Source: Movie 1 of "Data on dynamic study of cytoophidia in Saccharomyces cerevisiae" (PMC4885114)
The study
The authors film living budding yeast expressing one of six filament-forming proteins fused to GFP. They track the fluorescent structures, called cytoophidia (seen as foci or filaments), and analyse their dynamics.

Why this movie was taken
It is the raw recording for Acc1p (acetyl-CoA carboxylase). The strain comes from the yeast GFP clone collection. Stationary-stage cells, diluted in PBS, lie in a single layer on a glass-bottom dish and are imaged live at room temperature by laser-scanning confocal microscopy with a 63X objective. The single greyscale panel shows Acc1p-GFP fluorescence. Recorded at 1.29 s per frame for about 10 min; the printed clock runs from 0.00 to 601.14 s. The published movie was cropped and compressed. Scale bar 10 µm.

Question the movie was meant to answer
How do Acc1p-GFP structures in living yeast behave over about 10 min, in position, shape and brightness, and do they differ from one another?

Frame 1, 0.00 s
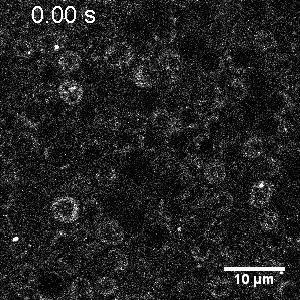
These are resting budding yeast whose Acc1p, the acetyl-CoA carboxylase, carries GFP. Acc1p is a large, biotin-dependent enzyme that makes malonyl-CoA, the committed building block for fatty acids. In growing yeast it works mainly in the cytosol and at the ER surface. When glucose runs out, the kinase Snf1 is known to phosphorylate and restrain it, and Acc1p can also polymerise into filaments or foci, the cytoophidia. Assembly probably stores the enzyme or tunes its activity while lipid demand is low. The experiment asks whether such assemblies stay put, wander, change shape or exchange enzyme over ten minutes.

At the start, most Acc1p appears dispersed, and only a few cells have concentrated it into an assembly. Many cells show only a faint haze. The clearest form rings about 4 µm across, as expected if Acc1p fills a thin shell of cytoplasm around a large vacuole that excludes it, although autofluorescence may contribute to so weak a signal. Against this, a handful of compact foci, roughly a micrometre or less, stand out, one of them lying at the edge of a ringed cell. None is clearly a long filament, though short rods could look like dots at this resolution. Cells whose assemblies lie outside the optical section would be missed.

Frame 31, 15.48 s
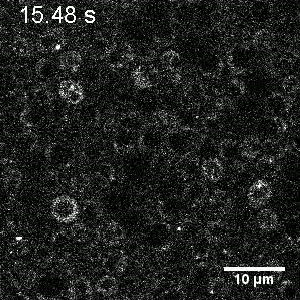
Over 15 s the Acc1p assemblies persist but jostle by different amounts, which suggests bodies stable on this timescale and held with different degrees of freedom. The focus near the lower left edge wanders about 0.7 µm and then drifts partly back. The one near the bottom centre makes a similar trip, about 0.8 µm out within 8 s and back to its starting place by the end. Both look more like confined jostling in the cytoplasm than directed transport, and the ringed cells hold nearly still, so whole-cell movement is an unlikely cause. The upper-left focus shifts only about 0.3 µm.

The focus at the edge of the ringed cell on the right stays visible throughout, flickering slightly as it shifts a few tenths of a micrometre. A weak spot at the upper left disappears within about 8 s. It probably left the thin optical section. Disassembly is possible, but no accompanying rise in dispersed Acc1p can be resolved.

The brighter cell at upper left also holds a weaker inner concentration that shifts slightly, probably Acc1p in cytoplasm squeezed between vacuole lobes, or a small assembly. The ringed distribution elsewhere is essentially unchanged.

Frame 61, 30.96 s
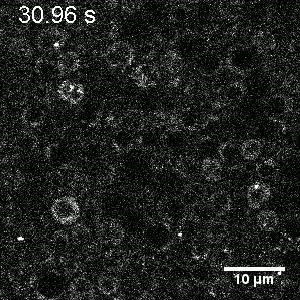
The Acc1p assemblies keep their identity and go on jostling inside cells that hold nearly still. The bottom-centre focus now drifts about 0.8 µm in small steps, in the opposite direction to its earlier excursion. The lower-left focus wanders out by several tenths of a micrometre and returns, ending with little net displacement, and the upper-left one still jitters. To-and-fro movement of this kind is expected of particles jostling in crowded cytoplasm and sometimes escaping a local confinement.

In the ringed cell on the right, the focus stays bright and slides about half a micrometre along the same edge. Small spots beside a faint cell right of the bottom-centre focus brighten around 26 s and then dim, probably by moving through the optical section.

Dispersed Acc1p shows no clear redistribution, and no focus visibly grows, divides or fuses.

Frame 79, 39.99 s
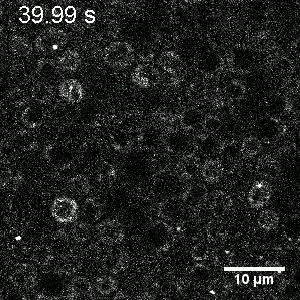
The Acc1p assemblies keep wandering independently rather than assembling or dissolving. The bottom-centre focus turns round and retraces nearly 0.8 µm toward where it was at 15 s, dimming modestly from about 34 s. The reversal argues against directed transport and fits random jostling along a stretch of cytoplasm. The dimming probably reflects small movement through the optical section, although loss of enzyme cannot be excluded. The upper-left focus shifts about 0.3 µm, and the lower-left one moves by up to 0.4 µm.

In the ringed cell on the right, the focus stays bright and slides a little along the cell edge, as if confined to the cytoplasm between vacuole and plasma membrane. Another compact body, faint before, brightens near the bottom edge from about 36 s, probably by entering focus.

In the brighter upper-left cell, the inner concentration persists beside a round, Acc1p-poor space. This fits cytoplasm packed against a vacuole lobe, though a small assembly remains possible.

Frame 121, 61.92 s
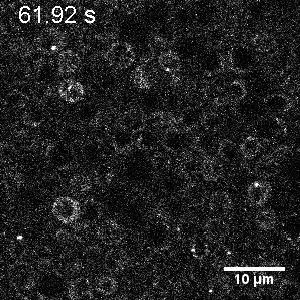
The Acc1p assemblies stay intact while moving little, so over this 22 s their positions change more clearly than their condensed state. The upper-left focus creeps another 0.4 µm the same way as before. It now lies almost 1 µm from its starting point, along the lower margin of a large, faintly labelled cell. The lower-left focus ends only about 0.2 µm from where it began. In the ringed cell on the right, the focus slips about 0.3 µm along the edge and stays bright, again consistent with confinement in the cytoplasm beside the vacuole.

The bottom-centre focus sways by about half a micrometre and stays visible, dimming only at the end. To its right, a faint cell shows a focus at its edge from about 54 s. Spots flickered near here before, so re-entry into focus is likelier than new assembly. A weak spot also appears from about 51 s at the rim of a ringed cell in the upper middle.

In the brighter upper-left cell, the inner patch still sits beside a round, Acc1p-poor space, as cytoplasm pressed against a vacuole lobe would.

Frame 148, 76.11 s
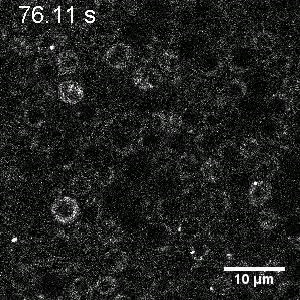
The Acc1p assemblies remain condensed and again take turns moving, which fits bodies that are sometimes loosely held in the cytoplasm. The lower-left focus, which had mostly jittered, now creeps about 1 µm one way from roughly 66 s without an obvious jump. It moves along the edge of its faint cell, and a run of random steps could produce this, so directed transport need not be invoked. The upper-left focus and the one in the right-hand ringed cell shift only about 0.2–0.3 µm.

At the rim of a ringed cell in the upper middle, a weak spot stays in place until about 72 s and is missing at 76 s. It probably slipped out of the optical section, though one frame cannot exclude disassembly.

The brighter upper-left cell keeps its inner patch beside a round, Acc1p-poor space throughout. Cytoplasm between vacuole lobes remains the likely reading, but a small assembly is possible.

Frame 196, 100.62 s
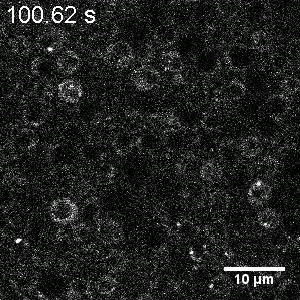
The Acc1p assemblies stay condensed through these 25 s, and their motion again looks like pauses broken by short excursions. The lower-left focus shows this best: it shifts about 0.6 µm within the first 4 s, then ends close to that place 20 s later. A brief release from local cytoplasmic crowding would do this. The upper-left focus instead keeps creeping, another half a micrometre the same way, so it is now about 1.5 µm from its start. A long run of random steps, or slow rearrangement of the cytoplasm carrying it, could explain this. In the right-hand ringed cell, the focus slides about 0.4 µm but stays at the edge, still confined beside the vacuole.

In the cell just below, a focus brightens steadily from about 88 s at the cell's margin, where only a weak concentration was visible before. It probably moved into the section, though growth cannot be ruled out. The bottom-centre focus fades around 84–93 s and returns by 97 s, nearly 1 µm from its earlier place, further supporting movement through the optical section. In the faint cell beside it, a second rim spot appears from about 93 s while the first persists. A second body entering focus is likelier than division, since no splitting is visible.

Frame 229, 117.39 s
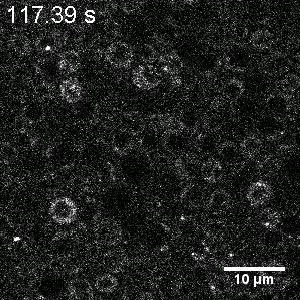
Over these 17 s the Acc1p assemblies keep their condensed form while jostling. The bottom-centre focus moves farthest, drifting just over 1 µm in small steps along the margin of its faint cell, whereas the upper-left and lower-left foci each end only about 0.1–0.3 µm away. These unequal motions fit particles in crowded cytoplasm held with varying freedom.

In the right-hand ringed cell, the focus stays at the edge throughout and merely weakens in the last frame, while the cytoplasmic ring persists. A slight move through the optical section would do this. The small focus in the cell just below it stays bright.

In the upper middle, one cell keeps its Acc1p as a crescent beside an off-centre vacuole. A spot flickers at the rim of the neighbouring ringed cell, where one was seen until 72 s; a single frame cannot establish new assembly.

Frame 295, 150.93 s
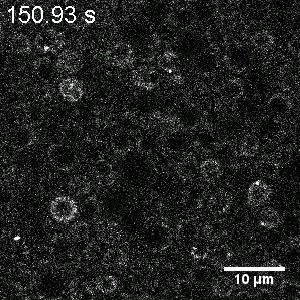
The Acc1p assemblies remain condensed over these 34 s, and one earlier ambiguity clears up. In the upper middle, a spot is visible from about 130 s onward at the rim of the ringed cell, within about half a micrometre of where one was seen from 51 to 72 s. It is therefore probably a real, mobile body crossing the optical section. In the right-hand ringed cell, the focus stays at the same edge and shifts about half a micrometre.

The drifting bottom-centre focus is visible until about 131 s but not from 134 s onward. Exit from the section remains likelier than dissolution, given its earlier return, though this absence is longer.

Confinement still differs between bodies. The upper-left and lower-left foci end within about 0.3 µm of their starting positions, whereas the focus in the cell below the right-hand ringed cell slides about 0.7 µm, still in its peripheral cytoplasm. The lower-left body keeps a slightly elongated shape lying along the edge of its cell, possibly a short rod, although movement during scanning could stretch it.

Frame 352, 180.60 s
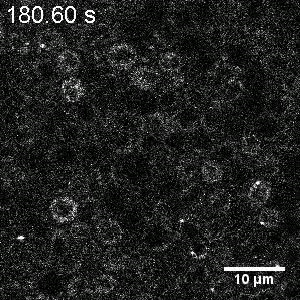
The Acc1p assemblies keep cycling in and out of view without lasting loss, which again points to durable bodies jostling in the cytoplasm. A focus returns near the bottom centre from about 152 s, some 2 µm from where the drifting body was lost but close to its earlier haunt. It then travels about 1.6 µm by 180 s along the margin of the same faint cell. This is plausibly the same body, though the gap prevents certain identification. The upper-middle spot comes and goes too: visible at 151 s, clear again at 165–175 s, and missing at 180 s. In the cell below the right-hand ringed cell, the focus weakens between about 155 and 163 s and brightens again by 168 s at nearly the same edge.

The lower-left focus moves about 0.7 µm within 5 s, slips partly back, then creeps out again. The upper-left one gradually drifts about 0.8 µm more in its old direction, so it now lies over 2.5 µm from its start, still along its cell's lower margin. The focus in the right-hand ringed cell hardly moves. The lower-left body still looks elongated, modestly favouring a short rod, although blur remains possible. Dispersed Acc1p shows no sustained change.

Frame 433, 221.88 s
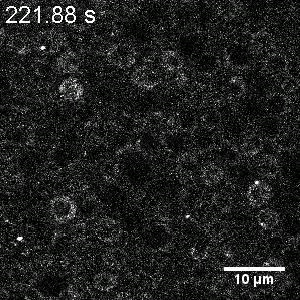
The Acc1p assemblies remain condensed over these 41 s, and their mobility still depends on where each sits. The focus in the right-hand ringed cell stays bright at the edge and shifts only about 0.2 µm, so it now looks tightly held, perhaps wedged between vacuole and plasma membrane or tethered. The upper-left focus stops its long creep and wavers within 0.4 µm of the far end of its path. The lower-left body swings by up to nearly 1 µm but ends within 0.3 µm of its start, always along its cell's edge, which fits jostling within a small pocket of cytoplasm. It keeps its slightly elongated shape.

The bottom-centre focus wavers until about 199 s, then hops roughly 1.5 µm within 10 s, dimming for a frame on the way. Such a burst fits brief escape from one pocket of peripheral cytoplasm into the next.

In the brighter upper-left cell, an inner concentration persists, too poorly resolved to separate a small assembly from folded cytoplasm. The upper-middle ringed cells keep their rings, so their cytoplasm and vacuoles have not visibly rearranged.

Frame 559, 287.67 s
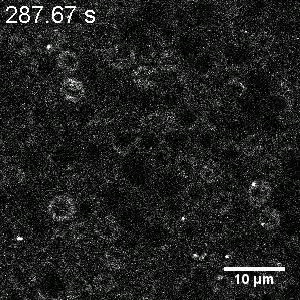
The Acc1p assemblies again stay condensed over these 66 s, and bodies that had settled move once more. The upper-left focus turns back and creeps about 1.1 µm toward a neighbouring ringed cell, with pauses, along the margin it had followed before. The reversal argues against transport in one fixed direction and fits slow wandering along a strip of cytoplasm; its own cell stays in place. In the right-hand ringed cell, the focus shifts over half a micrometre along the edge, mostly after 276 s, so it is confined to the periphery but can slide. The lower-left body strays about 0.4 µm and returns.

Near the bottom, a body beyond the faint cell returns from about 219 s and stays within 0.3 µm, and a focus in the faint cell's rim settles by about 243 s. They probably settled into the optical section, since spots flickered there before. The drifting bottom-centre focus is missing from about 232 to 248 s, then back by 250 s.

In the brighter upper-left cell, an inner strand again divides dark spaces, supporting cytoplasm between vacuole lobes.

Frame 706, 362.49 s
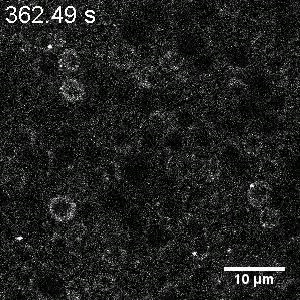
The Acc1p assemblies remain condensed past the six-minute mark, and several now sit in one place for most of this 75 s interval. The upper-left focus jitters about 0.3–0.5 µm around the position it reached on its way back, so it has paused partway along its cell's margin. The lower-left body hardly moves and still looks elongated, again allowing a short rod. In the right-hand ringed cell, the focus shifts about half a micrometre by 300 s, then pauses at the edge.

Others stay loose. The bottom-centre focus drifts back and forth by over 1 µm, flickers around 320–330 s and is lost again from about 361 s. The body beyond the faint cell, nearly still until about 322 s, is about 1 µm away and dimmer from 332–338 s, whereas that cell's rim focus stays put.

In the ringed cell nearest the upper-left focus, rim spots brighten around 326–338 s, then weaken. They are probably folded cytoplasm or small assemblies crossing the optical section; new assembly is not established.

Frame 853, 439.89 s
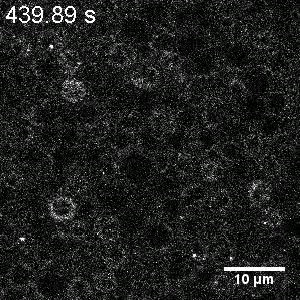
The Acc1p assemblies stay condensed past seven minutes, and different bodies again take turns moving. The lower-left focus barely moves until about 414 s, then shifts by 0.3–0.5 µm by 427 s. Over the same gap, the upper-left one shifts about 0.8 µm and partly returns. Their directions differ and the large ringed cell between them stays fixed, so stage drift cannot explain it; brief release from crowded cytoplasm remains likely. The lower-left body stays somewhat elongated along its cell's edge, but a short rod is still unproven.

In the right-hand ringed cell, the focus slides back more than half a micrometre toward its old place by about 390 s. It dims around 412–420 s, is bright at the same edge by 427 s and weakens again at 440 s. The focus in the cell below fades around 415–421 s and is back from 423 s. Both probably cross the optical section. The bottom-centre focus, visible again from 366 s, is lost between about 397 and 433 s and then returns. The faint cell's rim focus hardly shifts, whereas its neighbour ends over 1 µm away.

The brighter upper-left cell keeps a ring of cytoplasm with a small inner concentration.

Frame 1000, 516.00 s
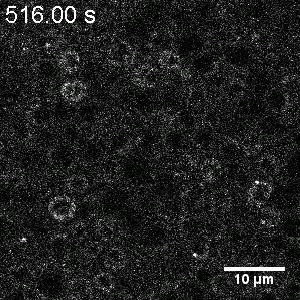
The Acc1p assemblies remain condensed past eight and a half minutes, and the peripheral ones still hold their places best. The focus at the faint cell's rim stays within about 0.2 µm, and the lower-left body ends only about 0.3 µm away after straying by half a micrometre. In the right-hand ringed cell, the focus is weak for most of 440–464 s, when it looks more like a dim streak along the edge. It is visible again from about 466 s, then slides nearly 1 µm to the upper edge, where it is bright by 502–516 s. That is another return within the same rim of cytoplasm, against lasting disassembly. A second, weaker spot lies beside it at 516 s, but one frame cannot establish splitting.

Other bodies visit only briefly. A spot at the rim of the upper-middle ringed cell is seen at 451–464 s and then missing, and the body beyond the faint cell fades after about 461 s. The bottom-centre focus is missing from about 469 s and glimpsed again at 500–510 s. All probably cross the optical section. The upper-left focus flickers, is bright at 502 s and dimmer by 516 s, having shifted about 0.6 µm.

In the brighter upper-left cell, the Acc1p ring persists and holds a small concentration to one side around 464–503 s, probably cytoplasm folded between vacuole lobes.

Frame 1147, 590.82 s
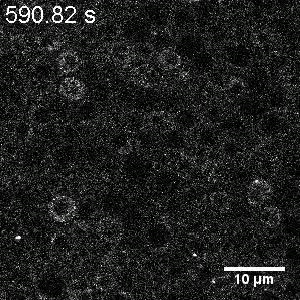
The Acc1p assemblies stay condensed through these 75 s, and their differences come more from how freely each moves than from visible growth or loss. In the right-hand ringed cell, one focus stays at the upper edge throughout. The second spot seen beside it at 516 s does not persist, so splitting is unsupported. The faint cell's rim focus again holds its place, but the lower-left body shifts about half a micrometre by 529 s, wavers along its cell's edge, and ends about 0.6 µm away. It keeps its elongated shape, as a short rod lying along the edge might.

The upper-left focus is bright at 529 s and dims around 541–549 s. It brightens again at 555–561 s while shifting nearly 1 µm, then stays weak from about 573 s apart from brief flashes. The body beyond the faint cell, missing since about 461 s, reappears for a few seconds around 555 s close to where it was lost. The focus in the cell below the ringed one slides about 0.6 µm by 565 s and is missing from about 581 s. Exit from the optical section remains likeliest for these losses. Bleaching may contribute, but bright foci elsewhere and the brief returns argue against it as the main cause.

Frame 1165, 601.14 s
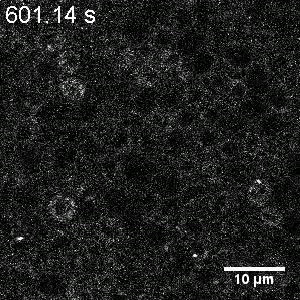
The Acc1p assemblies finish the recording condensed, and these last 10 s bring one more recovery. The upper-left focus, weak at 591 s, becomes bright and compact by about 595–599 s within roughly 0.4 µm of the same place, then dims again. Its earlier weakness was therefore not lasting enzyme loss or bleaching; small movements through the optical section explain it better. The ringed cell just beside it keeps its outline and its off-centre vacuole.

The right-hand ringed cell keeps its focus at the upper edge, and the faint cell's rim focus moves only about 0.1 µm. The lower-left body shifts by no more than about 0.2 µm and stays elongated along its cell's edge, as a short rod would; scanning blur remains possible.

Over ten minutes, then, these bodies differ mainly in confinement. Sustained growth, fusion or splitting was not seen, and enzyme exchange cannot be judged without a method such as photobleaching.

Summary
Acc1p, acetyl-CoA carboxylase, makes malonyl-CoA for fatty acid synthesis. In these resting yeast, most visible Acc1p-GFP is dispersed in cytoplasm, often as a ring around what is probably the vacuole, and a handful of cells also hold compact assemblies, mostly near the cell margin. Assembly may store or regulate the enzyme. In other yeast work Acc1 aggregates accompany both high and low activity [PMC9339284], and this movie does not test activity.

The assemblies stayed condensed for ten minutes and mostly jostled, while well-outlined cells shifted by no more than about 0.5 µm. The lower-left body swung along its cell's edge by up to about 1 µm yet ended less than 1 µm from its start. The upper-left one crept nearly 3 µm along its cell's lower margin by about 208 s, then came more than halfway back by 430 s. The right-hand ringed cell kept its focus at the edge, where it slid, faded at 440–464 s and returned. The bottom-centre body moved along its cell's margin, repeatedly leaving and re-entering view until about 560 s. Dispersed signal weakened gradually (about 15% in the brightest ring), probably through bleaching. Sustained growth, fusion or splitting was not seen.

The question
Partly answered. Acc1p-GFP assemblies persist, move intermittently and differ in freedom: the faint cell's rim focus shifts only about 0.3 µm between 362 and 601 s, whereas the bottom-centre body drifts over 1 µm within 17 s (101–117 s) and about 1.6 µm within 30 s (152–180 s). Position is therefore the best-supported answer. Small confined steps agree with the restricted mobility of large particles reported in glucose-starved yeast [PMC4811765].

Shape is less certain. The lower-left body looks elongated along its cell's edge almost throughout, about 0.9 by 0.5 µm against a rounder upper-left focus, but scanning blur could contribute. None forms the unmistakable rods seen in the study's Glt1p movie. Brightness is hardest to judge: foci fade and recover, most likely by crossing the single optical section. Without depth information or photobleaching, the movie cannot separate loss of enzyme from loss of focus, or show enzyme exchange.

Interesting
1. The upper-left focus moved one way for about 200 s and then came back, while straying less than 1 µm across the margin; the lower-left one filled its roughly 1 µm pocket within about 10 s. Slow cytoplasmic rearrangement around the vacuole could carry the first, but a long random run is possible. Low confidence; track both in volume with a vacuole marker, with and without actin disruption.

2. Cells with foci hold no less dispersed Acc1p than other cells here, so assembly shows no sign of emptying the cytoplasm, and the foci dim at least as much as the brightest ring. Low confidence, since eight cells in one section are few and bright foci saturate; measure total and assembled Acc1p per cell in unsaturated volumes.

3. The right-hand cell's focus keeps to the cell edge, sliding about 1.5 µm along it by 362 s and back to the upper edge by 506 s. Squeezing by the vacuole, or attachment to cortical ER or plasma membrane, could hold it there. In growing cells, peripheral Acc1 rods went with low activity [PMC9339284]; whether that applies to these foci is unknown. Peripheral confinement is moderately certain, its cause is not; image with vacuole and ER markers, then compare ER–plasma-membrane tether mutants.

